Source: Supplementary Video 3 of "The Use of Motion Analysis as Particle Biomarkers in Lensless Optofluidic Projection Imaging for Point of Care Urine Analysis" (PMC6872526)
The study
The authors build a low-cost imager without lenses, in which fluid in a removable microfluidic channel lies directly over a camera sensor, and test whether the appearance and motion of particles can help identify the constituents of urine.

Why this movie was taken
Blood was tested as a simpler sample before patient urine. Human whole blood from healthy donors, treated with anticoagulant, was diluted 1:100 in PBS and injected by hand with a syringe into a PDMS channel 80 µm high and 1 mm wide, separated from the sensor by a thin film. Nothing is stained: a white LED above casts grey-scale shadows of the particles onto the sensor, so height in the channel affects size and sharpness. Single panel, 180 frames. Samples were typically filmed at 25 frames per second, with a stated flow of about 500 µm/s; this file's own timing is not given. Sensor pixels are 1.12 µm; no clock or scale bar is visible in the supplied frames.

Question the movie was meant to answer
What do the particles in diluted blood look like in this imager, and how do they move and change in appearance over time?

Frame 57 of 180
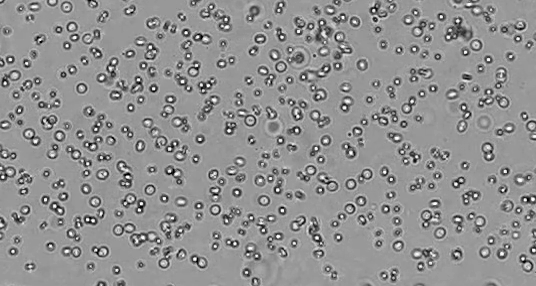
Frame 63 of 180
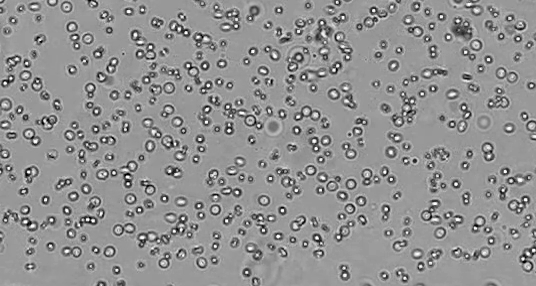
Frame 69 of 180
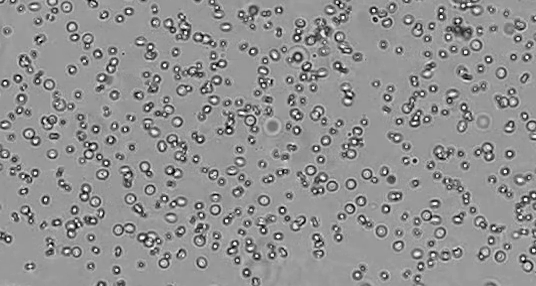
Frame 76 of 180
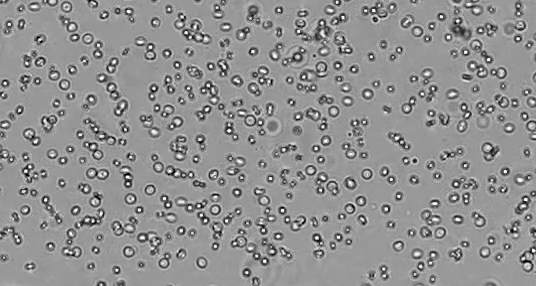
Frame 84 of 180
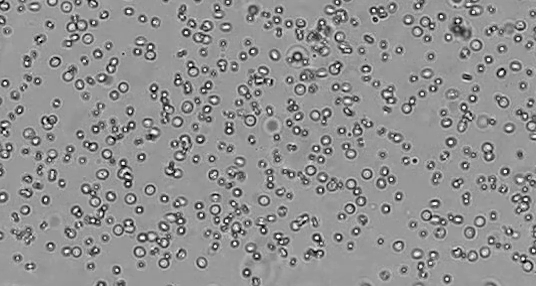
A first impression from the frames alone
Two neighbours travel at nearly the same speed but look different, and only one turns. Seen: over about ten frames both cells cover roughly eight to nine ring widths, the dark-rimmed disc only slightly more. Both take longer steps after about frame 72. The large ring becomes a tilted, narrow oval by frames 76-77, while the dark-rimmed disc looks much the same throughout. Inference: at matched speed the cells are either at similar heights or at mirror heights above and below the fastest layer. If heights are similar, the different shadows report cell shape (flat disc against rounded cell, or red against white cell) and not distance from the sensor. This is a natural control for the movie's main ambiguity.

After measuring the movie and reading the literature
Followed longer, both neighbouring blood cells turn over
Two neighbouring blood cells drift at nearly the same speed and cast different shadows, but the claim that only one turns comes from watching just ten frames: the smaller one appears edge-on about seven frames after the first.

What could not be tested comes first: the movie gives no direct height and no stain, so why the two shadows differ stays unknown. One pair of cells was followed; turning in other small discs was not counted.

Diluted blood flows left to right past many stuck cells. The first reader picked a large pale ring and a smaller dark-rimmed disc that travel at nearly one speed over frames 67-77, look different, and of which only the ring turns.

Within those frames the description is largely right. The ring covers 88 px and the disc 97 px. The dark ring lies at 5.3 px in one and 3.3-3.5 px in the other, before and after turning. The ring is edge-on at 79 and round by about 83. But the disc is about 12% faster and only about 0.6 ring width to the side, and the longer steps after frame 72 are shared by the whole field. The paper blames hand injection for irregular flow.

The biological point does not survive longer tracking. Two of two cells go edge-on at least once: the disc is a dark slash at 85-86 and a round bright-centred disc by 91, and a second slash takes its place at 113-116. That gives one disc interval of about 28 normalised steps. The ring's second turn, near 105-109, is hidden and only inferred. The authors' own red cell turns every 14-18 frames and looks round between, so a ten-frame window easily misses a turn. The weak link is identity: overlap precedes both slashes, and steady speed, which is only approximate, carries the disc across.

So this pair is not a clean contrast of a flat cell with a rounded or white cell. Mirror heights fit the matched speed; a smaller or thicker cell fits the size gap among moving cells. Several measurements went against a height reading: speed hardly predicts ring size, matched pairs are barely more alike than shuffled ones, and the diffraction model fits neither cell well. Tumbling theory allows 12-39 steps, too wide to decide.

The source paper, the nearest work, already states that red cells flip repeatedly, that other particles do not, and that height changes size and speed. It prints a flipping large ring above a non-flipping small bright-centred disc, three frames each. What remains is a caution from one cell: a disc resembling the 'non-flipping' particle appears to flip when followed longer.

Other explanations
1. Mirror heights, same kind of cell, ring far from and disc near the sensor (about 45% as main cause of the shadow difference). For: similar speed; both sizes occur among stuck cells (181 measured), presumed to sit on walls; the paper says farther looks larger. Against: moving cells also fall into two size groups with few at 3.3-3.8 px, where a continuous spread of heights should give a continuum; the expected convergence of the two groups at high speed is not shown (small group rises, rho=0.21, n=263; large group rho=0.06, n=40); a full-size discocyte near the sensor is modelled at about 4.2 px, above the disc's 3.4 px.
2. Similar height, different size or thickness (about 45%). For: the size gap; modelled rounder cells give 2.5-4.4 px. Against: the disc goes edge-on, so it is not a sphere. The model is uncalibrated and predicts a bright centre for a far discocyte, unlike the pale ring, which also counts against rival 1.
3. Disc is a white or spherical cell (about 7%): it goes edge-on and is the smaller of the two; no stain.
4. Identity swap within 67-77 (<5%): every frame linked.
5. The 85-86 slash belongs to another cell (about 15%): it lies within about 1.3 px of the fitted path, but overlap precedes it.

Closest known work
PMC6872526 (opened, the nearest): same movie, same flip against no-flip contrast, and the height/speed/size ambiguity in words. Left as new: only that one small dark-rimmed disc (1 of 1 followed) appears to flip when tracked longer.
PMC8767062 (opened, passages): single red cells tumble, flip-flop, roll or tank-tread with shear; viscous medium, known shear. Same phenomenon, different imaging and medium.
PMC10452265 (opened, passages): in-flow holography of urine supplies the phase and 3D information missing here; no matched-speed tumbling test in the passages read.
PMC11390135 (search opening only, not opened): holographic 3D localisation of flowing cells, the kind of method that could settle height.

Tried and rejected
Speed against ring radius (303 moving cells): rho=0.11, p=0.065. Speed-matched pairs differ by 0.68 px in radius, at the edge of the shuffled null (0.68-0.77); above speed 6 and 8 they lie inside the null. So neither reading of height gets population support. Small-ring cells: rho=0.21, p=0.0006, n=263; large-ring: rho=0.06, n=40. Discarded: a check (search radius limited) and a check radius fits (collapsed to zero for moving cells; its apparent matched-pair effect vanished once fixed). Diffraction simulation undecided. Disc changes at 74 and 97 rejected as overlaps.

